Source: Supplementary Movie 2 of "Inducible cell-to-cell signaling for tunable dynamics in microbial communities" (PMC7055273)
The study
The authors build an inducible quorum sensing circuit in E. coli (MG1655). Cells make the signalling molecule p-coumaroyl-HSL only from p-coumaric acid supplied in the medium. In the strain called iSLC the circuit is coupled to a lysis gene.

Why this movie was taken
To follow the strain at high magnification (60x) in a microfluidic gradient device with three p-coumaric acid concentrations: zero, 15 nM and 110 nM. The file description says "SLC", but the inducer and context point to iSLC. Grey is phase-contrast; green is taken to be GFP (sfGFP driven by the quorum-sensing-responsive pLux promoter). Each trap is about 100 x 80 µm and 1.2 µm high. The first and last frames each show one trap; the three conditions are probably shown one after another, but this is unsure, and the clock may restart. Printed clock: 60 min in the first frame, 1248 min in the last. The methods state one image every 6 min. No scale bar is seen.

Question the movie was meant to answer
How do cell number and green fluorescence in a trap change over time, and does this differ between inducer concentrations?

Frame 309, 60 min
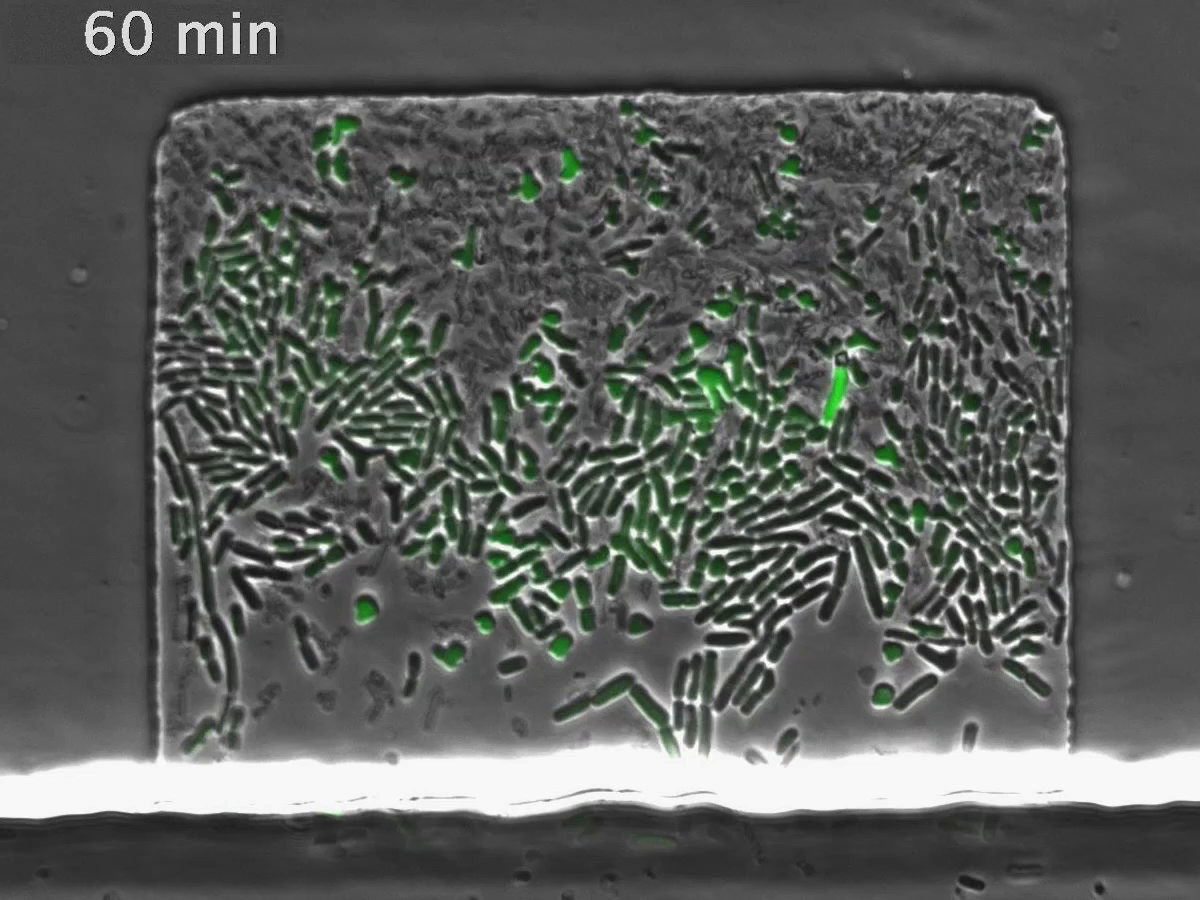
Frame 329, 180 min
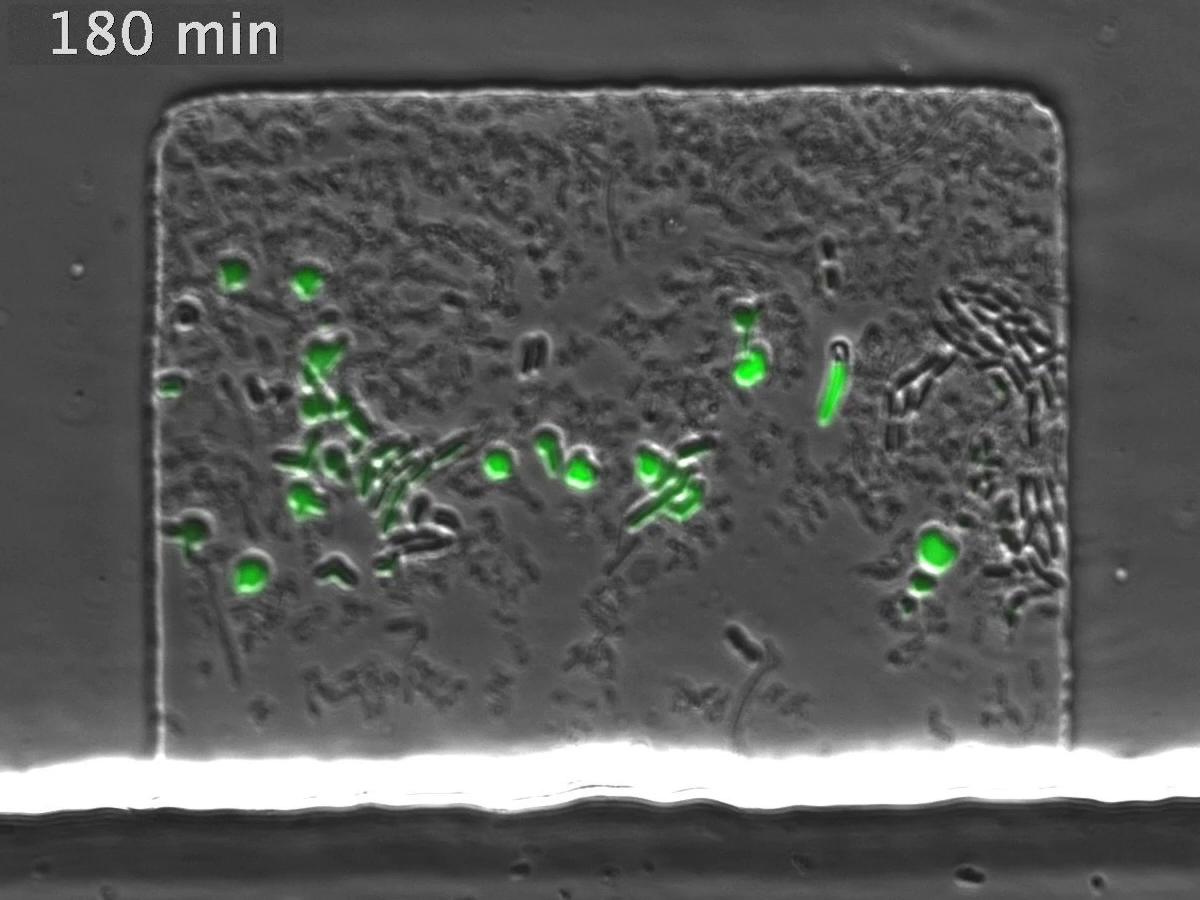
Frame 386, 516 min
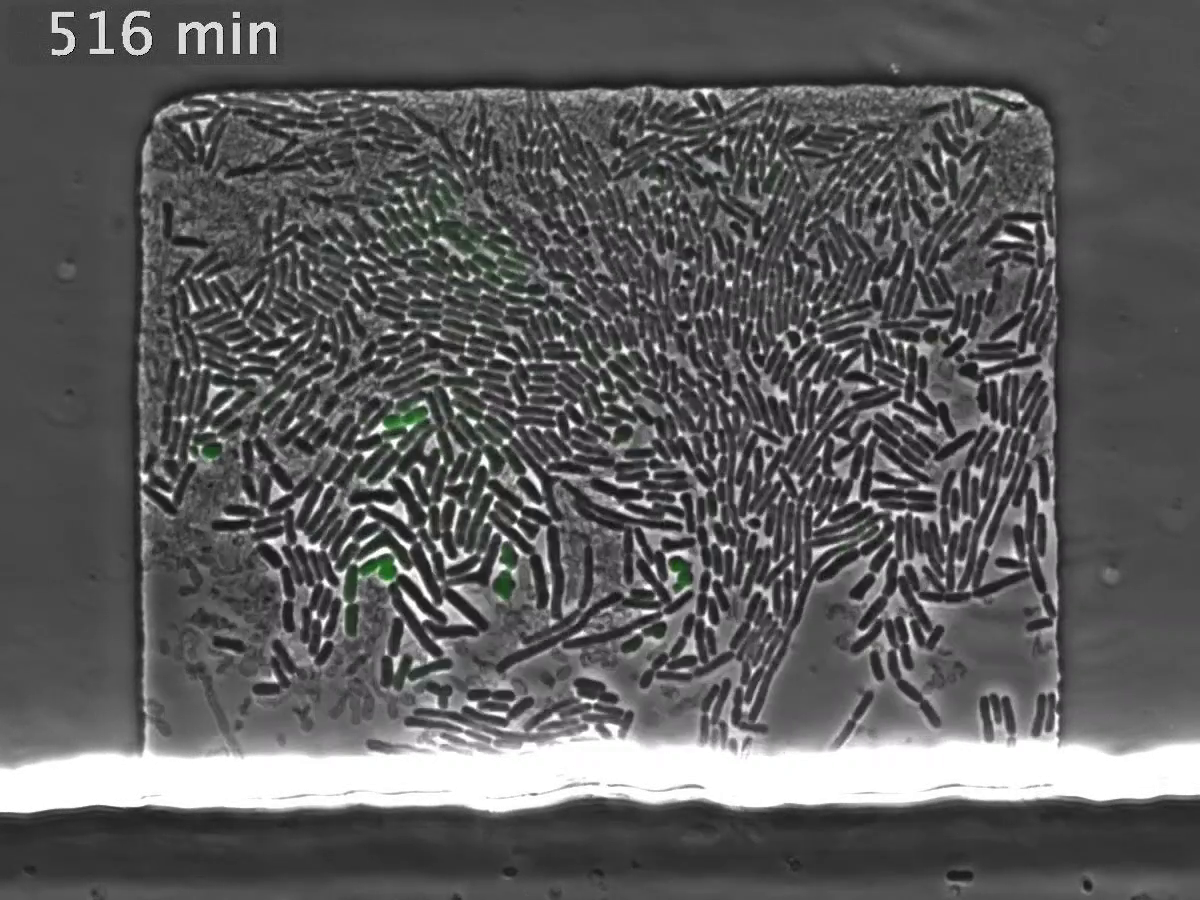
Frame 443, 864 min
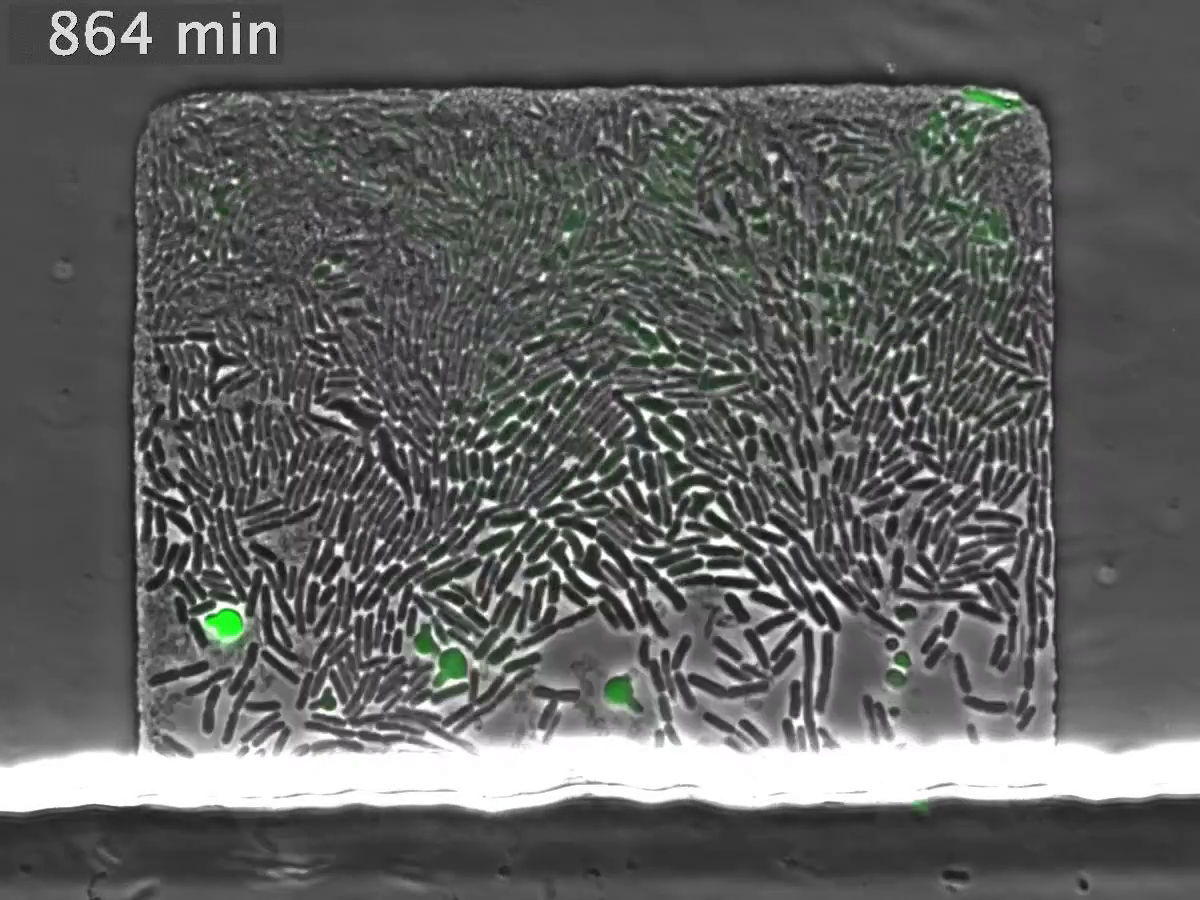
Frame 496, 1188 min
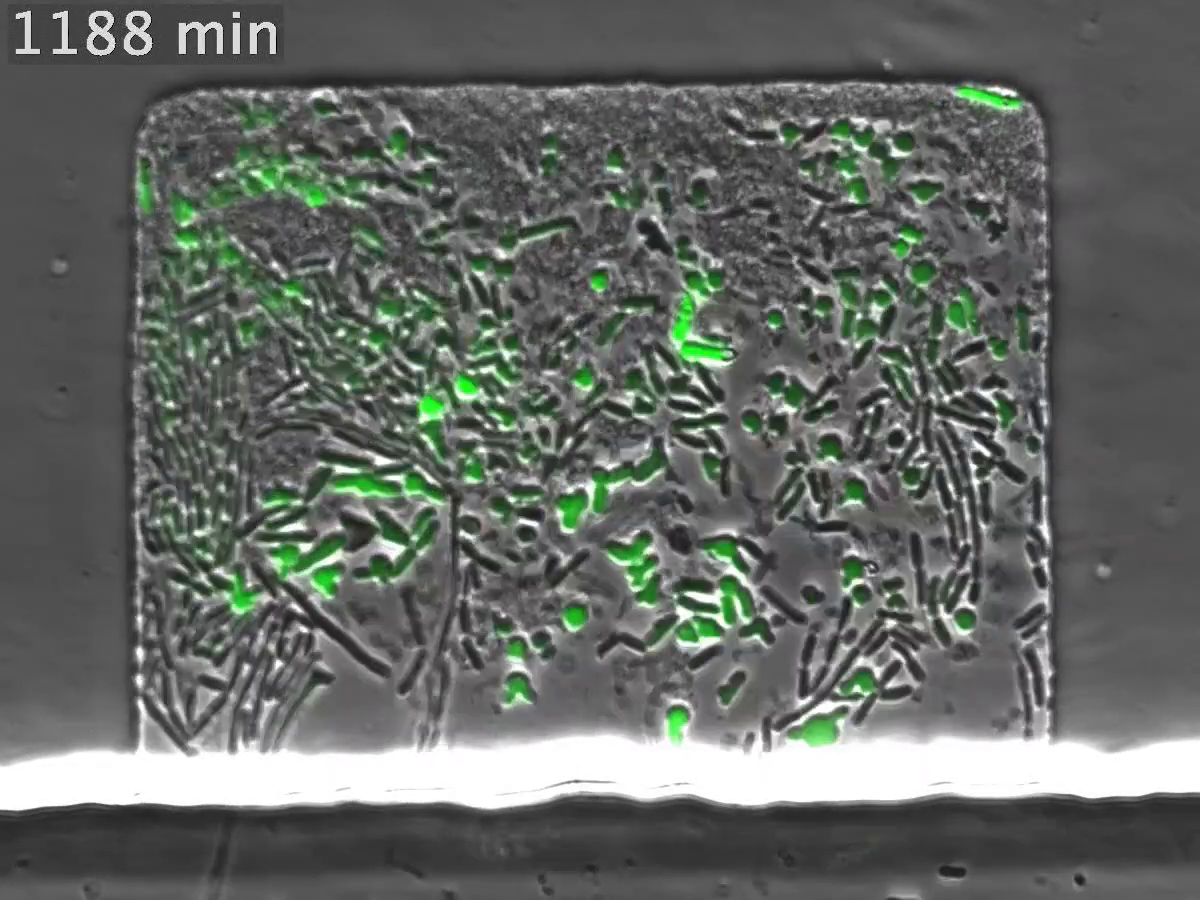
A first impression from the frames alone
Non-growing, GFP-rich rods pass through lysis that kills their growing neighbours. Seen: very bright rods neither lengthen nor divide and keep a rod shape while neighbours balloon or become ghosts. The 15 nM corner rod persists through the later collapses, and one 110 nM rod is still bright at 1248 min, after all visible growth has stopped. My notes also record a non-dividing bright pair at 0 nM, so the state does not need the inducer. Known: in a related circuit the lysis protein blocks wall-precursor synthesis and cells lyse as they try to divide. Inference: a cell not building wall should be immune to its own lysis gene, so arrest would give tolerance while stable GFP accumulates undiluted. The circuit could thus select for a dormant, protein-loaded subpopulation. Whether these cells are viable is unknown.

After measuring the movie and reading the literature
Damaged-looking cells stop growing but keep gaining GFP
In bacteria built to burst themselves, a handful of rod-shaped cells, most with a visible gap or ring inside, stop growing yet gain green protein for hours; at the highest dose filmed close up, three of four were lost later, so they outlast neighbours but are not immune, and whether damage or arrest came first is untested.

What cannot be settled comes first: no dye, no strain without the lysis gene, no wash-out. Viability, and whether damage or arrest came first, are untested. At 60x there is one trap per dose.

The arrest is real. At 110 nM rod A keeps its length from frame 587 to the end; two 15 nM rods also hold theirs. Similar rods occur without inducer.

The claim that they pass through lysis mostly fails. At 110 nM 3 of 4 rods are lost: one vanishes whole, one fades, one loses all green in a single decoded step while its body stays. The 15 nM centre rod is gone by frame 363, and a bright 0 nM rod by frame 201. Rods do tend to last longer (144, 420, 540, at least 1176 min) than round cells (median 36, n=12, maximum 420), with left-censoring. This is delay, not immunity.

Two features were missed. First, a gap or ring inside the envelope in 10 of 11 rods inspected. In 3 of 3 rods filmed while dim, it was visible before strong green. Second, green rises and holds in 5 of 6 cleanly measured rods at 0 and 15 nM; the sixth rises and falls back. The 110 nM rods are too saturated to count. The corner rod keeps rising when the population falls, against display rescaling. At fixed length over hours, the likely cause is continued protein synthesis (inference), so 'dormant' is a poor word.

My reading is that incomplete lysis injures some cells, which stop growing, keep making GFP and later fail (about 50%). Against it: a neighbour with an internal dot became a ghost, gap frequency in dim cells is uncounted, rods were chosen for brightness, and growth before the gap was not tracked. Arrest-first tolerance (about 25%) has a strong precedent: in PMC2377270 ampicillin lyses growing E. coli while non-growing GFP-holding cells stay viable. Lysis-independent arrest is about 20%. Tip plasmolysis is known in E. coli mutants of similar viability (PMC8386018). High GFP alone does not protect: one round cell reached 223, then vanished.

Persistence, not rod shape, repeats at 10x: 24 of 64 bodies at 330 nM remain from 354 to 1338 min. The paper shows residual bodies in Figs 2f and 3c without comment and plots only trap-level signal. What seems left as new is multi-hour GFP gain in gapped, arrested rods in a lysis circuit: a new case of a known kind.

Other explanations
1. Arrest first, hence tolerance of the lysis gene (first reader; about 25%). For: rods mostly outlast round cells; PMC2377270 shows ampicillin lysing growing cells while non-growing GFP-holding cells stay viable. Against: 3 of 4 lost at 110 nM; no regrowth seen; gaps point to damage; GFP gain does not fit 'dormant'.
2. Arrest unrelated to lysis protein, e.g. ageing, wall adhesion, other envelope damage (about 20%). For: also at 0 nM, several near the closed end. Against: 0 nM has leaky lysis, so it does not exclude the lysis protein; no clean control exists.
3. Dead cells holding old GFP (about 4% for rods with measured rise; open for rod A after saturation). Against: the rise at constant length.
4. Display, bleed or selection alone (about 1%). Saturation, blooming and selection are real and limit the numbers. High GFP is not special to rods: one round cell went from 71 to 223 over 420 min, then vanished.

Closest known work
PMC2377270 (opened, keyword passages), nearest: non-growing E. coli keep GFP, survive ampicillin that lyses growing cells, and some regrow. Same: non-growers outlast wall-targeted lysis. Differs: GFP retained, not newly gained; stationary-phase origin; antibiotic, not a lysis gene; viability tested, unlike here. Left as new: GFP gain for hours in gapped, arrested rods inside a lysis circuit, and their later loss.
PMC8386018 (opened, passages): plasmolysis at the cell tip in E. coli envelope mutants, in about half or more of double-mutant cells, with viability similar between strains. Same: polar gap in live culture. Differs: no lysis protein, no arrest, electron microscopy.
PMC7055273 (source, opened): same movie, population level.
Not opened, abstract openings only: PMC6794480 (protein synthesis sustains arrested Rhodopseudomonas), PMC4353708 (single-cell colicin lysis-gene heterogeneity), PMC5362813 (viable cells left after gene E lysis).

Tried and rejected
First tracking used wrong positions and found nothing; crops mis-centred; both redone. Automatic tracking merged the 15 nM pair and, in places, the 0 nM rod with neighbours; local brightness at set positions was used instead. In a check, '0 left vert' and '0 upper diag' caught neighbouring rods and '0 upper long' missed its rod: none is used. Neighbour growth by dark area (0.080 to 0.229 in 96 min) includes cells moving in, so no growth rate is claimed. Display rescaling rejected by the corner rod. High GFP as a rod marker rejected. Gap as a predictor of survival rejected by the dotted cell that lysed. Movie 1 spot shape too blurred to use. Searches gave weak matches, so absence in print is not proven.

